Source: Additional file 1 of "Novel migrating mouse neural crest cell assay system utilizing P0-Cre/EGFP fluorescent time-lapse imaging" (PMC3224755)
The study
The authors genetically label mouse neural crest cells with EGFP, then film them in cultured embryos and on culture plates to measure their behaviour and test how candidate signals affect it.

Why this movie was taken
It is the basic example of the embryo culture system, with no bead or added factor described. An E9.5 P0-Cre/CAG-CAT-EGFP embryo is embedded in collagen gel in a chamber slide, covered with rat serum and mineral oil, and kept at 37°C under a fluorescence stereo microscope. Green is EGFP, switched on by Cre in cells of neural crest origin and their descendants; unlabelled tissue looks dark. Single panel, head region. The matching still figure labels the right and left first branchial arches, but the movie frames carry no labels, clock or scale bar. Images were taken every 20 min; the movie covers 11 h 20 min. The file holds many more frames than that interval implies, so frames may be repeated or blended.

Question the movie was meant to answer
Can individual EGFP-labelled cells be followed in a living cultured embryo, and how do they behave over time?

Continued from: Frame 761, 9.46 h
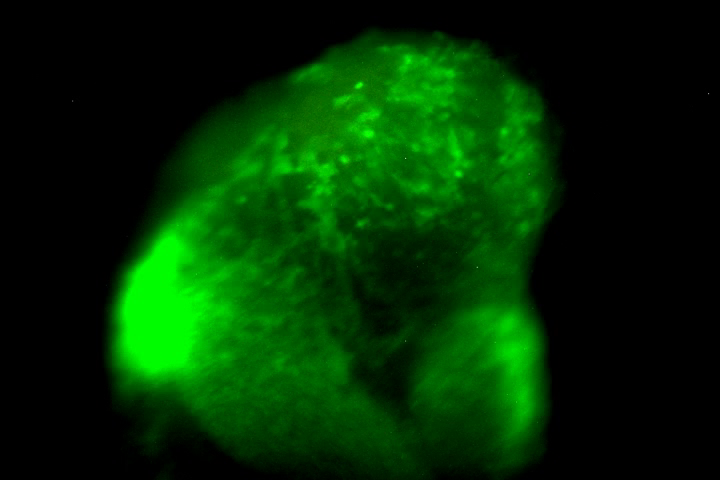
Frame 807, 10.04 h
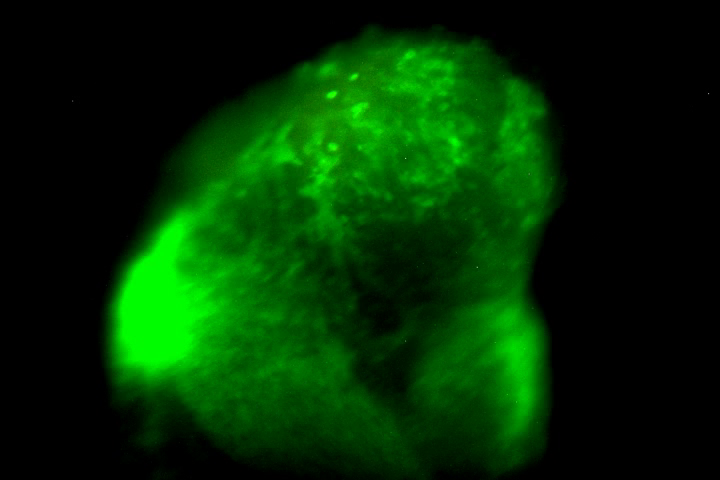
The two crest-derived bodies I described as parting stay separate and move slightly farther apart, which supports their being distinct cells. The trailing bar gathers into a compact, bright EGFP-positive body, mainly in one step midway, and now resembles its partner. A cell retracting its protrusions could do this. Their new similarity makes a recent division somewhat less unlikely, but no rounded mother cell preceded them, so loosening of an elongated cluster remains the better guess.

Their travel is still largely shared: the bar-like cell, now a broad patch below them, and a rounded cell above the midline column also drift crownward and toward the brighter arch's side. Because the spacing between them changes, some local rearrangement probably adds to tissue carriage.

The column persists, but its strand to the arch blurs and its base flares, so my suggested bridge is weakened. The saturated core's upper tip extends toward the head while the outer rim softens, again suggesting tilt or focus change. The midline gap survives only as a dark pocket at its upper end, with signal across its lower part.

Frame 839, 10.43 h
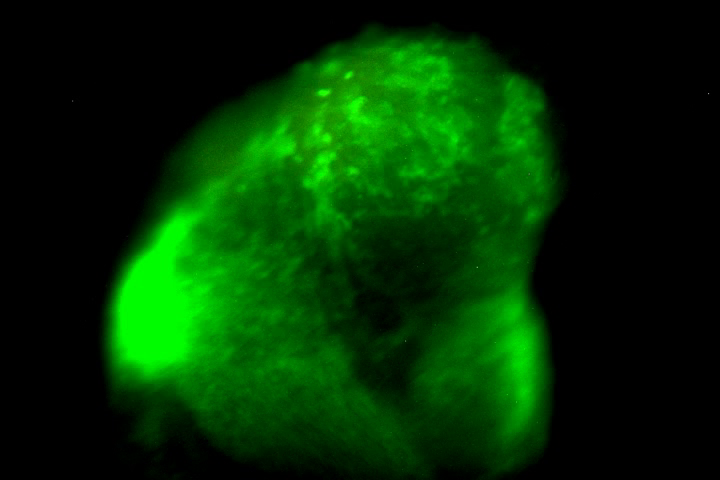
The crest-derived cells of the upper head keep drifting toward the brighter arch's side, with the clearest shape changes around mid-interval. The two separated EGFP-positive bodies stay distinct and their spacing grows only slightly, again fitting separate cells on shared tissue. The trailing one moves a little farther and flattens sideways, so its earlier compaction was not lasting; a cell re-extending protrusions could do this, and nothing suggests a division.

The rounded cell above the midline column moves crownward by about a cell length, then loses its smooth outline among neighbouring spots. The column below contracts into a brighter, lobed cluster near its top while its base stays flared. Together they look like a loose chain, as crest cells form when they adhere to neighbours, but no cell can be followed joining it. Spots along the outer rim sharpen too, so focus probably contributes. Both arches and the midline gap hold their shape.

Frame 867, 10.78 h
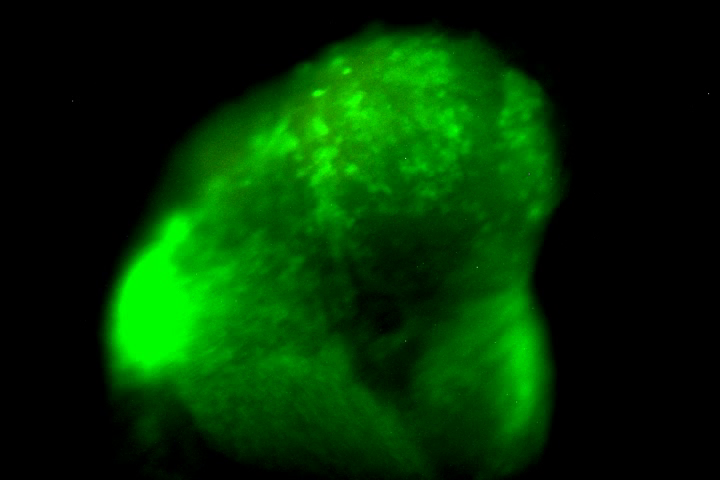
The crest-derived cells above the midline column draw into a tighter group while the upper head keeps carrying its cells slowly along. Separate EGFP-positive spots there become one lobed patch, mostly early in the interval, and the cluster below broadens with short, finger-like edges. Crest cells adhering and extending protrusions could do this, though overlap at a changing angle would look similar.

The two separated bodies remain distinct. The leading one moves slightly crownward and the other toward the brighter arch's side, so their spacing widens a little. Because their paths diverge, shared tissue drift alone does not fully explain their movement; local cell motility or uneven stretching probably adds to it.

The saturated core's tapered upper tip narrows into a knob, so its earlier extension was not steady outgrowth. Cell-like spots sharpen across the outer rim and upper head together, again pointing to a focus or tilt change. Both arches and the midline gap hold their shape.

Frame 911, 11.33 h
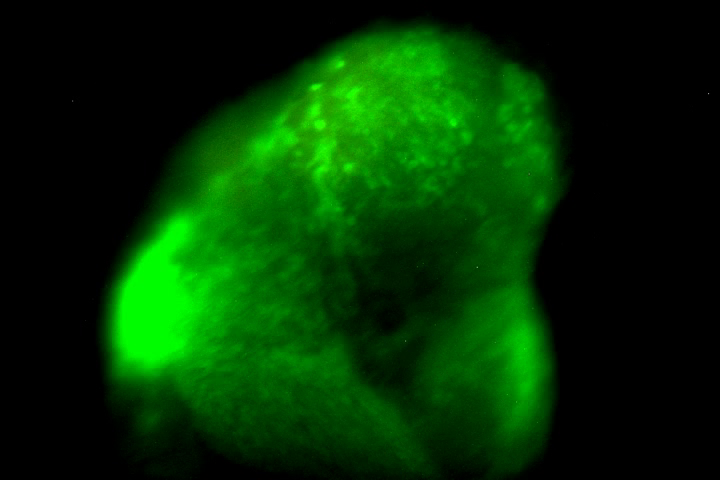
The crest-derived cells of the upper head end the recording still carried crownward, mostly as part of the shared tissue. The two separated EGFP-positive bodies move together by about a cell length and keep nearly the same spacing, and a spot low on the outer rim also shifts crownward. My suggestion that their diverging paths showed local motility is therefore weakened.

Local rearrangement continues alongside this drift. Around mid-interval, the lobed patch above the midline column resolves into a compact, rounded cell with smaller spots above it, and the column beneath becomes narrower and more continuous. Cells rounding and realigning could do this, but so could a focus change; no daughters appear. The saturated core's knob broadens again, so it was not stable outgrowth.

Both arches and the midline gap persist. Overall, some labelled bodies can be followed for hours, but tissue movement and changing depth prevent confident measurement of their own migration.

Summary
Cranial neural crest cells supply much of the facial mesenchyme, and P0-Cre permanently marks that ancestry with EGFP, though midbrain crest less fully than hindbrain crest (PMC6099459). At 0 h labelled cells already fill both first arches and form a network in the upper head, so most colonisation came before filming. An early brightening comes mostly in one image step, too fast for EGFP accumulation. By 2.4 h the cleft beside the outer rim is partly filled, while the upper head dims and its network gives way to scattered spots. From about 3.4 to 6 h the upper border of the brighter arch loosens into strands; by 6.15 h the upper head shows many rounded bodies, which look angular again by 6.52 h. From about 7 to 11.33 h, upper-head cells drift crownward largely together, while a midline column forms and persists.

The arches also change steadily. The brighter arch's outer edge moves outward by several cell diameters over the movie, most of the midline gap fills from below between about 8 and 9.3 h, and the opposite arch loses half its central brightness while its outer flank brightens after about 6 h. Growth, swelling and rotation could all contribute.

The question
Partly. EGFP-labelled cells or small clusters can be followed in the living embryo, especially in the upper head from 6.15 h. The best example is the bar-like body: by 8.0 h it had moved about twice its own length, well over twice as far as a bright neighbour, so individual migration is likely; later it mostly moved with the tissue and broadened into a patch by 9.5 h. A different, elongated body ahead of it came apart into two at 9.1 to 9.3 h, and these and a nearby rounded cell were followed to the end. Their drift is largely shared. No division or death was clearly seen. Cells in the dense arches and saturated core could not be followed. The file holds 61 distinct images, which would span 20 h at the stated 20-min interval instead of 11 h 20 min, so speeds are uncertain nearly twofold.

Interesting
1. A midline column of labelled cells is visible at 9.46 h and remains at 11.33 h. It could be crest aligned along a vessel or tissue boundary, or a fold seen edge-on. I am fairly sure it persists, but unsure what it is. Confocal stacks with PECAM-1 and laminin staining would help.

2. The saturated mass does not change steadily: its saturated area triples by 2.6 h, shrinks below half of that by 5.2 h, triples again by 9.7 h, and ends tapered. Such swings fit depth, tilt or signal better than cells joining and leaving a ganglion, but reshaping of ganglion or arch mesenchyme is not excluded. Shorter exposures, light-sheet imaging, and SOX10 and TUBB3 staining could distinguish these.

3. The upper head changes from a fine network at 0 h to bright, separate bodies at 6.15 h, over a diffuse signal that keeps rising to 11.33 h. A second embryo from the study, filmed with a PDGF-AA bead, also brightens diffusely. Here some light outside the EGFP channel appears after about 9 h, so autofluorescence may add to EGFP accumulation and scatter. I am confident in the appearance, not the cause of the separate bodies: EGFP level, adhesion, culture stress or focus. A Cre-negative embryo, three-dimensional nuclear-reporter imaging, and cleaved caspase-3 and phospho-histone H3 staining would test it.

